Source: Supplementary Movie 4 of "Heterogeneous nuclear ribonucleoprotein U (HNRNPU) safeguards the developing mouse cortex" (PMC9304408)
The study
HNRNPU is a nuclear protein involved in RNA splicing and chromatin organization; mutations in its gene cause human brain disorders. The authors use mice with a floxed (Cre-removable) Hnrnpu allele to ask what the protein does in embryonic cortical cells.

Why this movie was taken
It is one of four recordings comparing no Cre with Cre driven by different promoters. Here E13 Hnrnpu fl/fl brains were electroporated with a dual-colour Cre reporter (CAG::SL) plus Ta1::Cre, which is meant to act in postmitotic neurons; the other Cre movies use a constitutive promoter or an intermediate-progenitor promoter (Tbr2). The cortex was then dissociated and plated. Green (ZsGreen) marks cells carrying the unexcised reporter; red (mCherry) is made once Cre has excised the green cassette; yellow is overlap of the two. Single panel, spinning-disk confocal, started 24 h after plating, one image every 5 min for about 5 h (printed clock 0:00 to 4:55 h). Scale bar 30 µm.

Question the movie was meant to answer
How do the green and red labelled cells behave over the recording, and do they stay intact?

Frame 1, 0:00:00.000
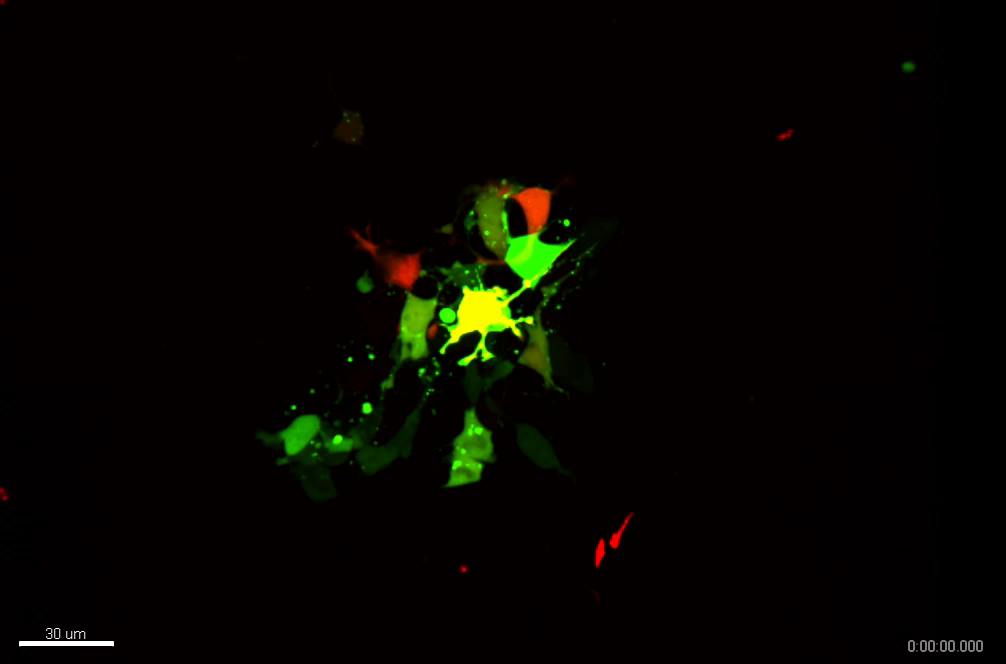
Dissociated E13 cortex contains radial glial progenitors, intermediate progenitors and young neurons, which re-adhere, clump and extend processes in culture. HNRNPU normally supports splicing and chromatin organization in their nuclei. Here Ta1::Cre should remove Hnrnpu mainly in postmitotic neurons, and the movie asks whether those cells then survive. mCherry reports that Cre has cut the reporter plasmid; it does not show that both Hnrnpu alleles are gone or that existing HNRNPU protein has decayed.

At 24 h after plating, most labelled cells sit in one loose cluster in mixed reporter states. Two bright mCherry-dominant cells have smooth, filled bodies, one with a frayed process, so they look intact; two very faint mCherry-only cells lie at the cluster's left edge. Several cells carry mainly ZsGreen, many of them dimly, probably because they took up less plasmid or diluted it by dividing. The brightest cell has both proteins and stubby, branched processes, while a dim isolated cell above the cluster and a punctate cell below it also hold both; these probably combine recent or incomplete excision with lingering ZsGreen.

Some damage may predate the recording: round ZsGreen bodies and puncta are scattered among the cells, and small compact mCherry pieces lie away from the cluster. These could be apoptotic fragments, dissociation debris or, for some puncta, vesicles or reporter aggregates within cells.

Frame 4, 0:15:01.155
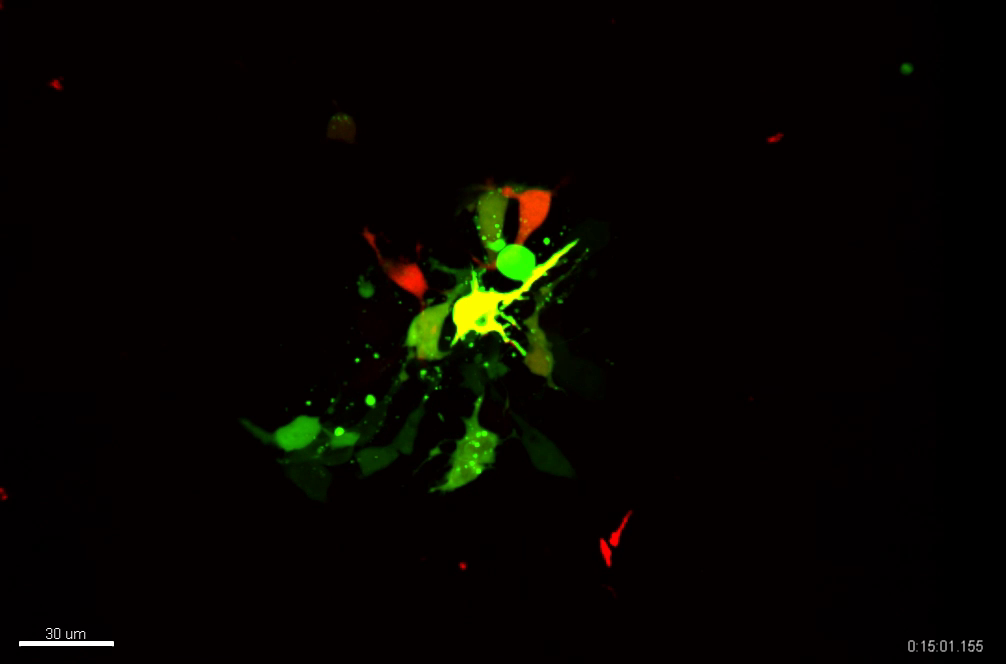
The brightest ZsGreen-dominant cell, next to the upper mCherry cell, gives up its angular, attached shape and rounds into a smooth sphere about 12 µm across over these 15 minutes. It has no blebs or fragments, so this could be mitotic rounding of a progenitor in which Ta1::Cre is inactive. Early death or simple detachment can look the same, and only division or breakup will decide.

The left mCherry cell draws its broad body into a spindle and gathers its frayed end into one narrower process, either by ordinary actin and microtubule remodelling or as early withdrawal. The double-positive cell withdraws or rearranges its stubby branches while one long process becomes dominant, which may be neuronal polarization.

The lower punctate cell, which holds dim mCherry as well as ZsGreen, reshapes with its puncta still inside, favouring vesicles or aggregates there over loose debris. The round ZsGreen body beside the double-positive cell is lost from view by 15 minutes; it may be covered, displaced or engulfed.

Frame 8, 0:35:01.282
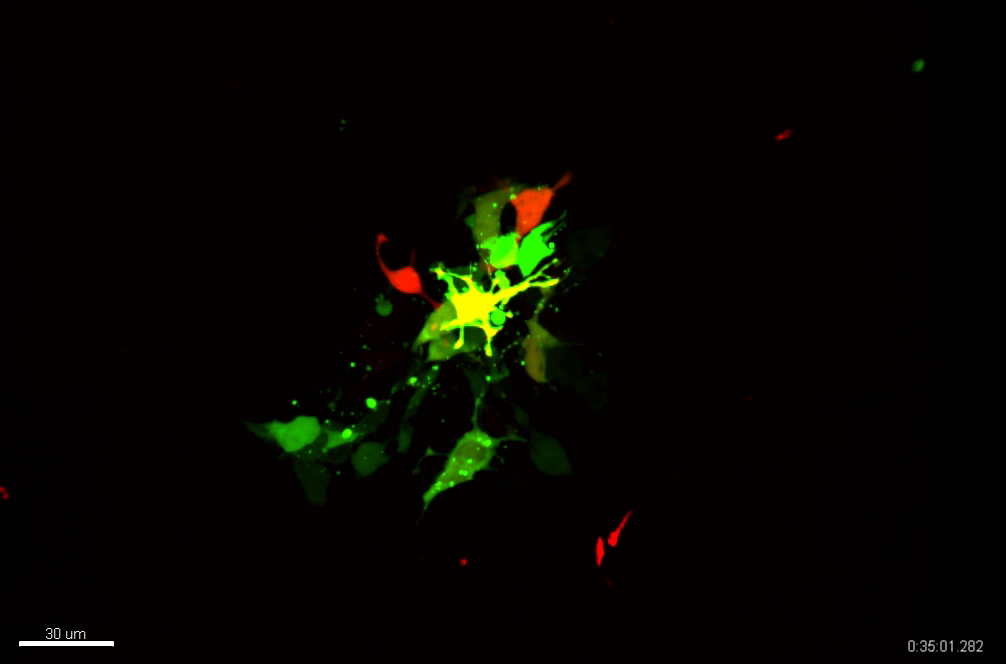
The rounded ZsGreen-dominant cell completes a division: the sphere has become two touching lobes by 20 minutes, and by 35 minutes one daughter has spread into an angular shape with pointed protrusions while its sister stays compact. Splitting followed by re-spreading settles the earlier question in favour of mitotic rounding, so this was a cycling progenitor, consistent with little or no Ta1::Cre activity.

The isolated, dim double-positive cell above the cluster probably dies by lysis. It has lost its process and become a smooth oval by 20–25 minutes; then its diffuse mCherry and ZsGreen vanish together between 25 and 30 minutes, leaving only a few ZsGreen puncta, as expected if its membrane ruptured and soluble protein escaped. Detachment is less likely because the puncta stay put. In the companion no-Cre recording, an isolated ZsGreen cell rounds and vanishes in the same way, so this loss cannot be assigned to HNRNPU deficiency.

The bright double-positive cell splits its long process and regrows several others, which weakens the polarization reading. The ZsGreen body beside it reappears, so it was probably just covered. The left mCherry cell remains intact, with a compact soma and a thin, curved process.

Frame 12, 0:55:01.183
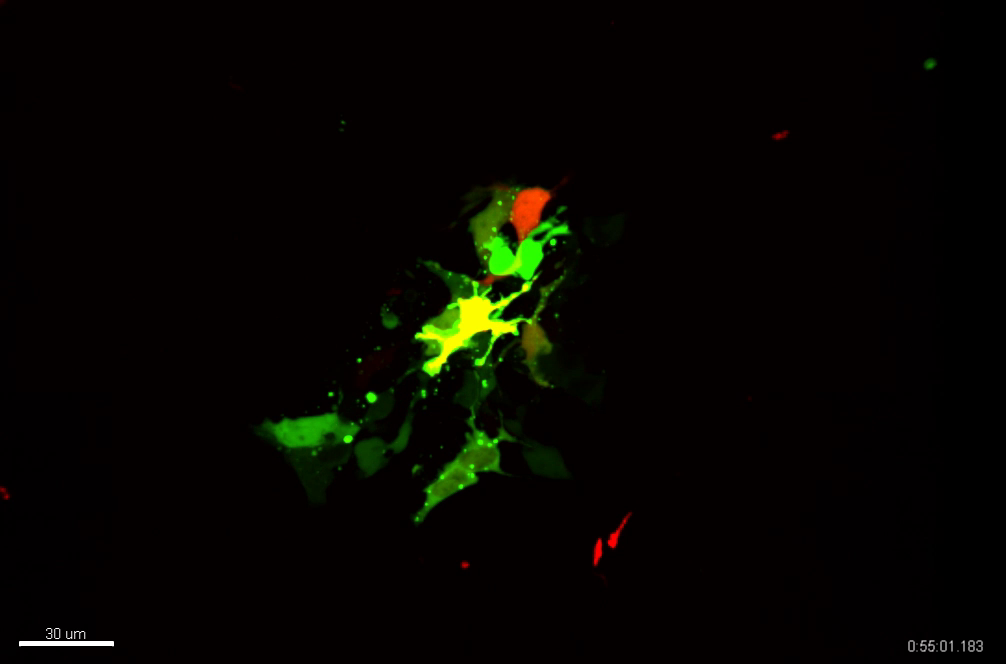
The left mCherry cell probably dies. Its curved process thins by 40 minutes, and by 45 its soma is a smooth sphere, with a separate mCherry remnant where the process tip had been. The sphere is still filled at 50 minutes, but by 55 its mCherry is gone, leaving a faint ring-like remnant in place. Process breakdown, rounding and abrupt loss fit membrane rupture and escape of soluble mCherry, possibly after an apoptotic programme; the remnant makes detachment less likely. One of the two very faint mCherry-only cells nearby, a disc about 9 µm across, also vanishes between 40 and 45 minutes.

All three cells lost so far had expressed mCherry, which fits a cost of Hnrnpu deletion but is too few to show it. By contrast, a dim ZsGreen cell at the upper right probably divides: a dark patch marks its centre at 40 minutes, and by 45 it is two bodies, each with a dark patch that may be condensed chromatin, although two stacked cells moving apart would look similar.

The upper mCherry cell stays filled, though rounder. The bright double-positive cell shifts its thickest branches toward the lower cluster. Both earlier ZsGreen daughters persist, one still extending protrusions.

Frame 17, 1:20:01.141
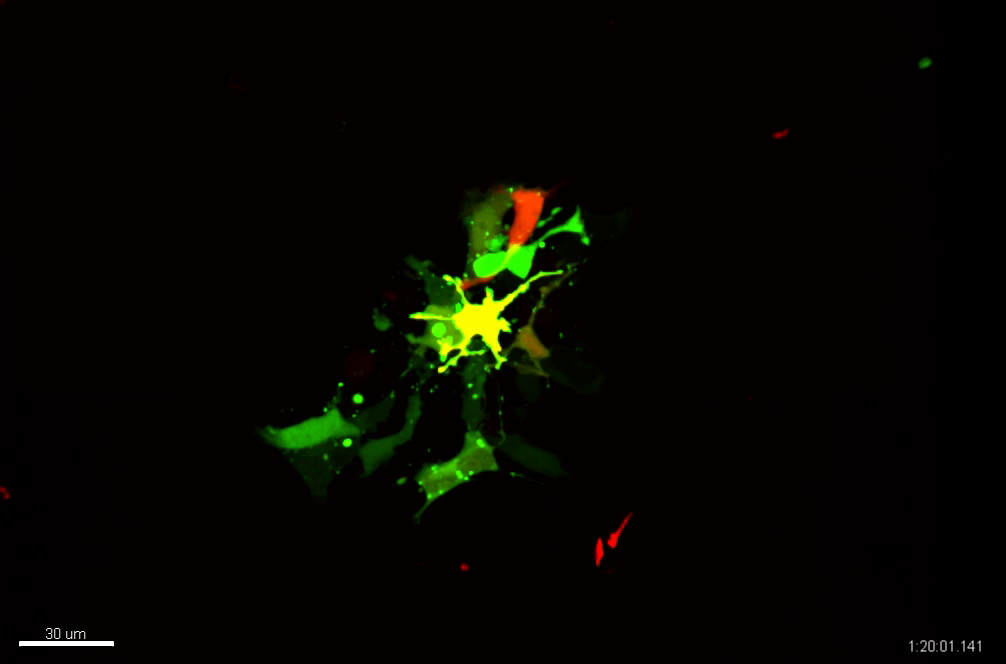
No further labelled cell is lost, and the survivors spend these 25 minutes remodelling. The remaining very faint mCherry-only cell, left of the cluster, may be the exception: it shortens from a spindle after 1:05 and is a smooth disc by 1:20. This could be mitotic rounding or the rounding that preceded the left mCherry cell's disappearance.

The upper mCherry cell lengthens from a rounded body into a tapered column, with a process running past the ZsGreen daughters toward the double-positive cell. Its smooth, filled soma shows that Cre excision is not immediately lethal, although HNRNPU protein may still persist there.

The double-positive cell pulls its mass back from the lower-left branches into a compact soma with radiating processes, while the one beside the daughters lengthens and thins. This turnover probably reflects actin-driven protrusion and retraction, without stable polarity so far. Its retreat exposes a round ZsGreen body of about 4 µm on or inside a dimmer neighbour, perhaps an engulfed fragment or a large vesicle.

The angular ZsGreen daughter extends a process with a broadening, growth-cone-like tip, while its sister flattens into an oval. A dim ZsGreen cell below draws its rounded soma into an elongated band, so motility is not confined to mCherry cells.

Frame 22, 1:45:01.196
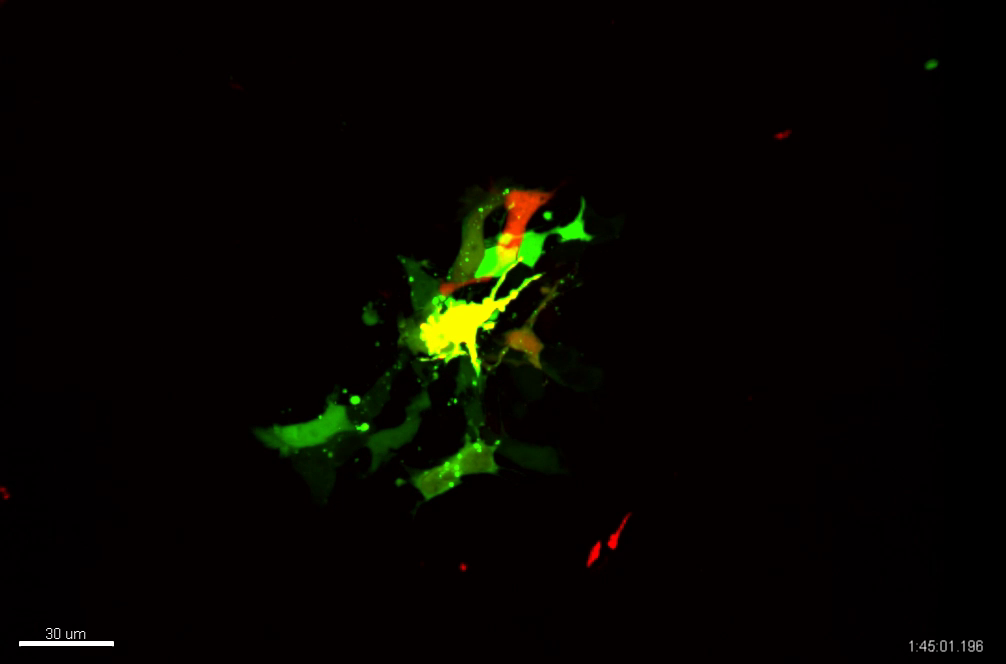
The remaining faint mCherry-only cell left of the cluster probably dies: filled and round at 1:20, it is gone at 1:25. Spindle, then disc, then abrupt loss repeats the left mCherry cell's rounding and disappearance, so membrane rupture is likely, although no remnant is seen and detachment is possible.

The bright double-positive cell shifts its mass toward the cluster's left side and spreads over the dimmer neighbour, covering its round ZsGreen body. Its left branches are taken up, and by 1:45 that side has a lumpy edge, probably ruffles or short protrusions, though early blebbing is possible. The cell still holds two filled processes toward the ZsGreen daughters and sends a new one downward, favouring active remodelling for now.

The compact ZsGreen daughter becomes angular by 1:30 and spreads, so its earlier compactness was probably delayed spreading. The upper mCherry cell stays filled and now overlaps both daughters; the mixed signal there is probably stacked cells rather than new co-expression.

The dim double-positive cell alongside rounds its soma. Its long process is thin and dotted with ZsGreen puncta, but its mCherry runs unbroken along it, so this need not be degeneration.

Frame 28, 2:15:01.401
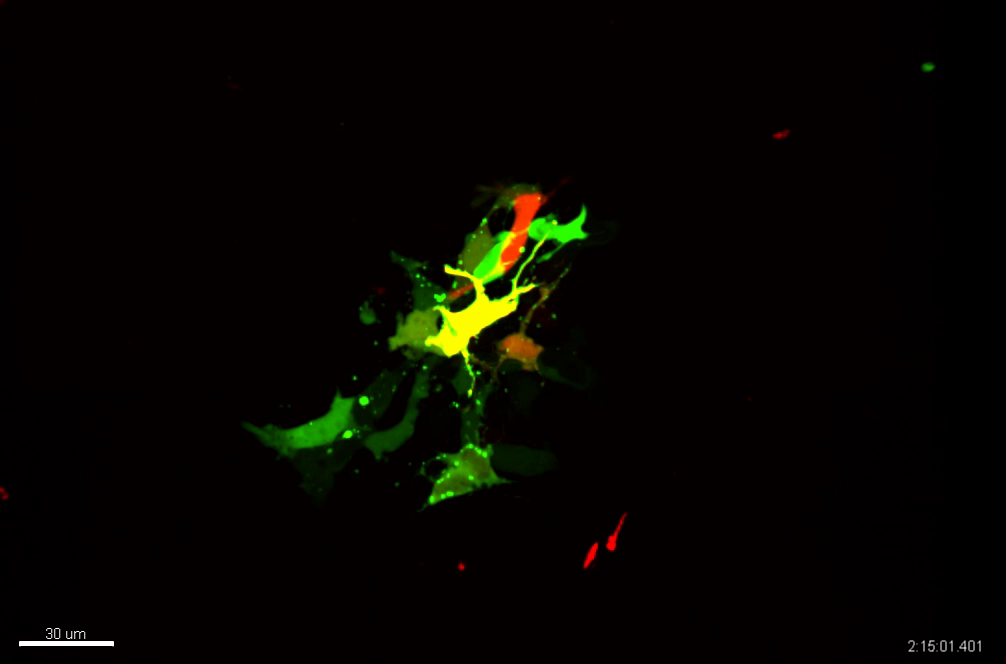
The cells remodel without a clear new loss. The bright double-positive cell retracts its lumpy left edge by 2:00 and becomes smooth and angular, which makes ruffling or short protrusions likelier than the blebbing I considered. Its downward process lengthens until about 2:00, then thins, while a new upper-left branch appears by 2:10 and thickens, probably through competing actin-driven protrusion and retraction. Its retreat uncovers the dim neighbour, still filled but without the obvious round ZsGreen body, which may have moved or remain hidden.

The dim double-positive cell to its right rounds, then becomes angular again by 2:10, as a living, attached cell would. Its process still carries ZsGreen puncta on a continuous mCherry shaft. The upper mCherry cell stays filled and narrows, so excision remains compatible with survival here.

One ZsGreen daughter shifts its mass into its broad-tipped process by 2:15, probably a soma translocation, while the other elongates. The isolated mCherry pieces barely change, consistent with inert debris.

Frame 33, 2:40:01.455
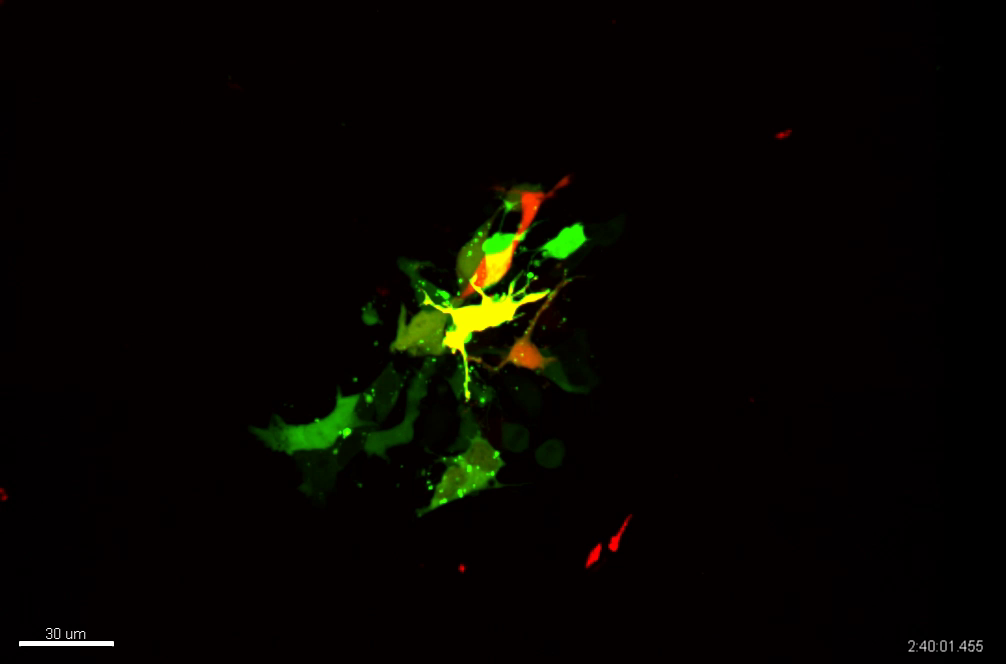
Another progenitor divides. The dim ZsGreen cell beside the lower punctate cells draws in its flat body from 2:20, is a smooth oval by 2:30, and at 2:40 is replaced by two similar round bodies about 12 µm apart. Their matched size and smoothness favour cytokinesis over fragmentation; re-spreading would confirm it. As with the first division, the mother shows no obvious mCherry, consistent with Ta1::Cre being inactive in cycling cells.

The lower punctate cell now shows two paler, nucleus-like areas divided by a seam, so it is probably two closely apposed cells, both dimly mCherry-positive.

The upper-right ZsGreen daughter finishes moving its soma into the leading process by 2:20 and becomes compact, supporting translocation. The upper mCherry cell narrows at its upper end and gains bulk below, perhaps as its nucleus moves, while its upper process fills by 2:40.

The bright double-positive cell withdraws its long upper-right process, shortens its downward one to a stub by 2:25, then regrows it by 2:35. Its dimmer right neighbour keeps a filled soma and two processes, and its mCherry brightens while ZsGreen holds steady, as expected when the excised reporter is being expressed. No labelled cell is clearly lost.

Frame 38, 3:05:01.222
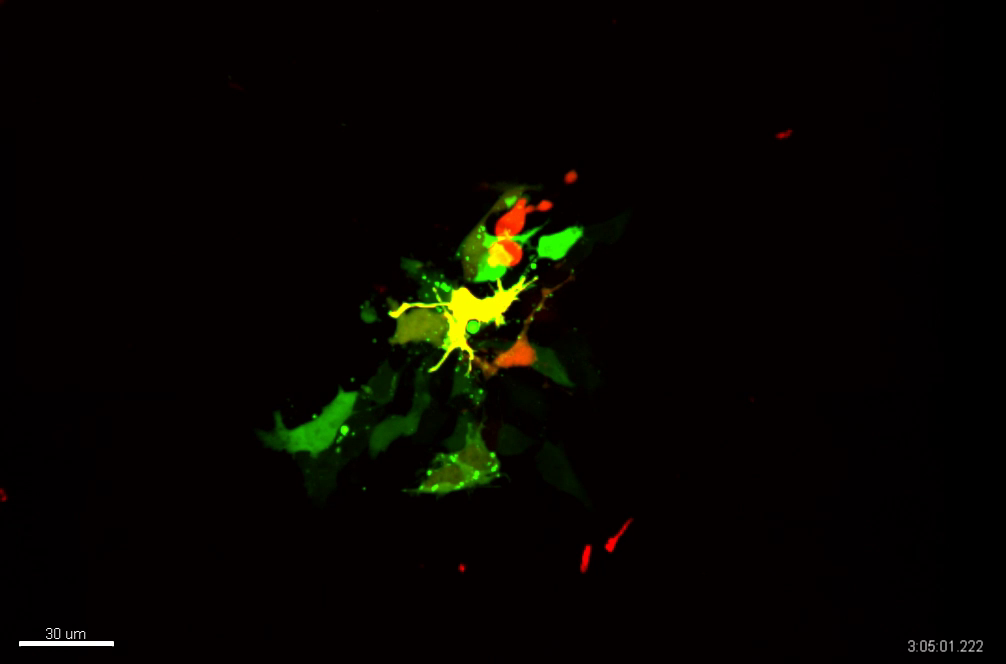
The upper mCherry cell probably enters division. Its upper process thins away by 2:50, stranding the tip, its lower process is withdrawn, and by 3:00 its soma is a smooth, compact oval. By 3:05 a furrow separates two filled lobes, the upper with a short, blebbed extension. Taking in both processes, compacting and then pinching in the middle fit mitosis and cytokinesis; apoptotic blebbing remains possible, because the left mCherry cell also left a process tip behind before vanishing, but neither lobe shrinks or fragments here. Re-spreading would favour division. If so, Ta1::Cre has acted in a cell still cycling, or in one finishing a last division.

The two ZsGreen daughters confirm their division by spreading from about 2:45, the lower one becoming elongated and angular. The bright double-positive cell extends a leftward process over its neighbour and uncovers a round ZsGreen body at its right edge, perhaps the earlier one displaced.

The dimmer right double-positive cell keeps a filled soma, and mCherry in its soma and long process keeps rising, to about three times its 2:20 level by 3:00, with ZsGreen little changed. The process bears ZsGreen puncta but stays continuous, so I see no breakdown.

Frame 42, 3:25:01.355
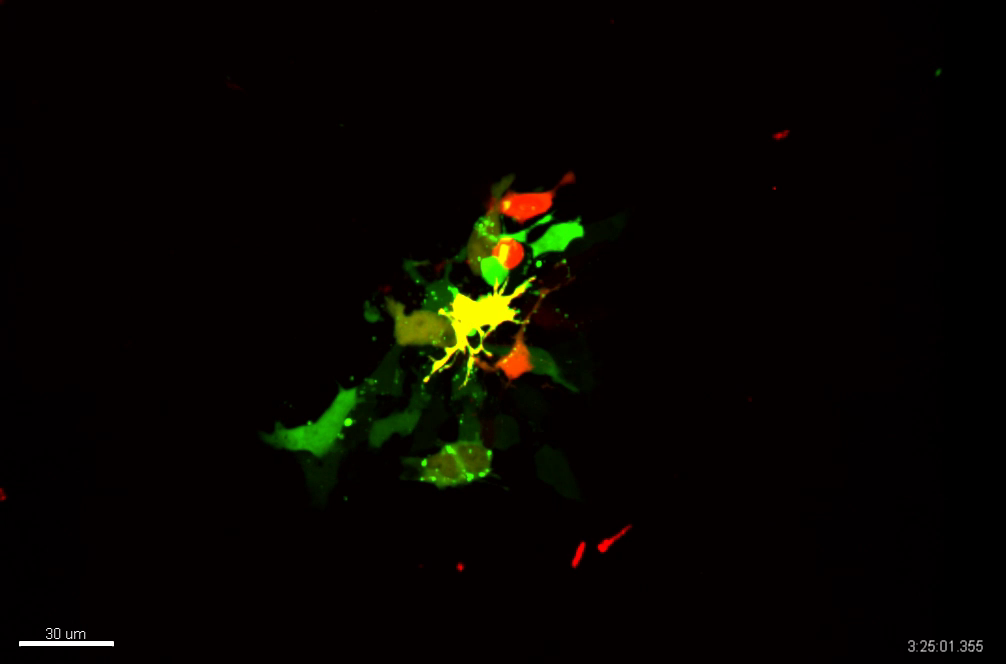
The upper mCherry cell does not break up; its two lobes behave like living cells, which strengthens the division reading. By 3:10 the upper lobe spreads and its blebbed extension refills toward the stranded tip; by 3:15 it is broad and angular, and it stays spread and joined to that tip. The lower lobe separates and becomes a smooth sphere about 9 µm across. This is probably a division with one daughter re-spreading first, although two stacked cells moving apart would look similar. Ta1 promoter activity has been described in some cortical progenitors, so an mCherry-positive dividing cell is plausible. The rounder daughter could simply be slow to spread, or be failing.

The bright double-positive cell withdraws its left process, extends and then retracts a lower-left branch, and finishes with many short branches. The dimmer right double-positive cell stays filled, its process still studded with ZsGreen puncta. The lower punctate pair pulls in its pointed edges and becomes compact, with a seam and two paler nuclei now plain. No labelled cell is clearly lost.

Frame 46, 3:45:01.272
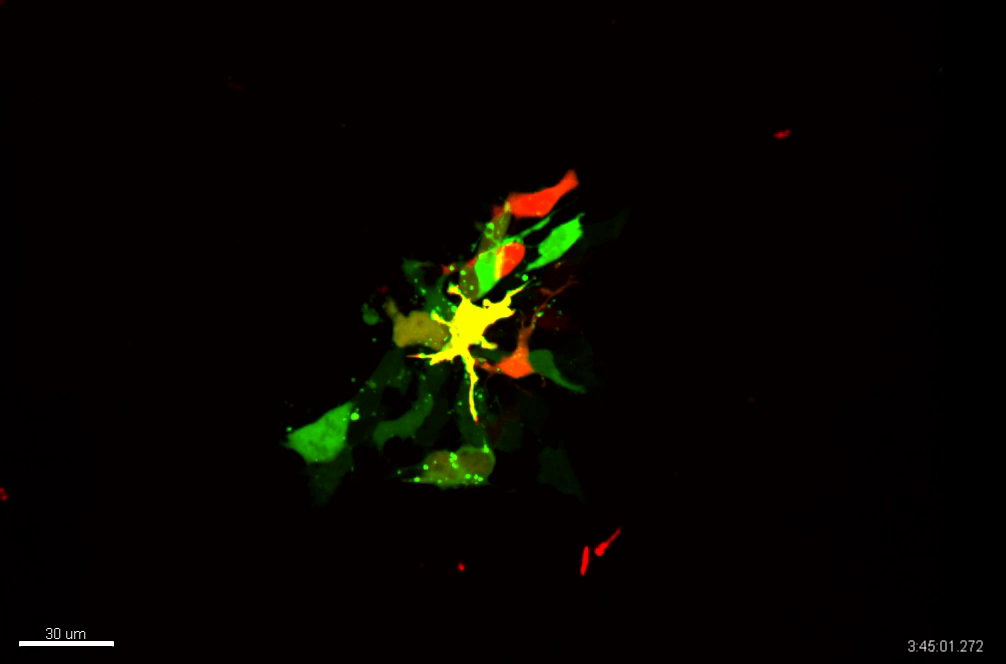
The lower mCherry lobe now behaves like a living daughter. It stays a smooth sphere until 3:30, becomes oval by 3:40, and by 3:45 is elongated and filled, perhaps with a process running behind the lower ZsGreen daughter. Its sister refills the neck to the once-stranded tip and becomes a tapered spindle. Re-spreading on both sides strengthens the division reading over failure, although two stacked cells remain possible.

The bright double-positive cell trades many short branches for two long ones. Its downward process roughly doubles in length from 3:30 to 3:40, at about 1.4 µm/min, nearly reaching the lower punctate pair, then partly retracts; the left one shortens too. This probing and withdrawal probably reflects continued cytoskeletal turnover without fixed polarity.

The large lower-left ZsGreen cell pulls in its left extension after 3:35 and compacts, which may be rear retraction or pre-mitotic rounding. The dimmer double-positive cell stays filled, and no labelled cell is clearly lost.

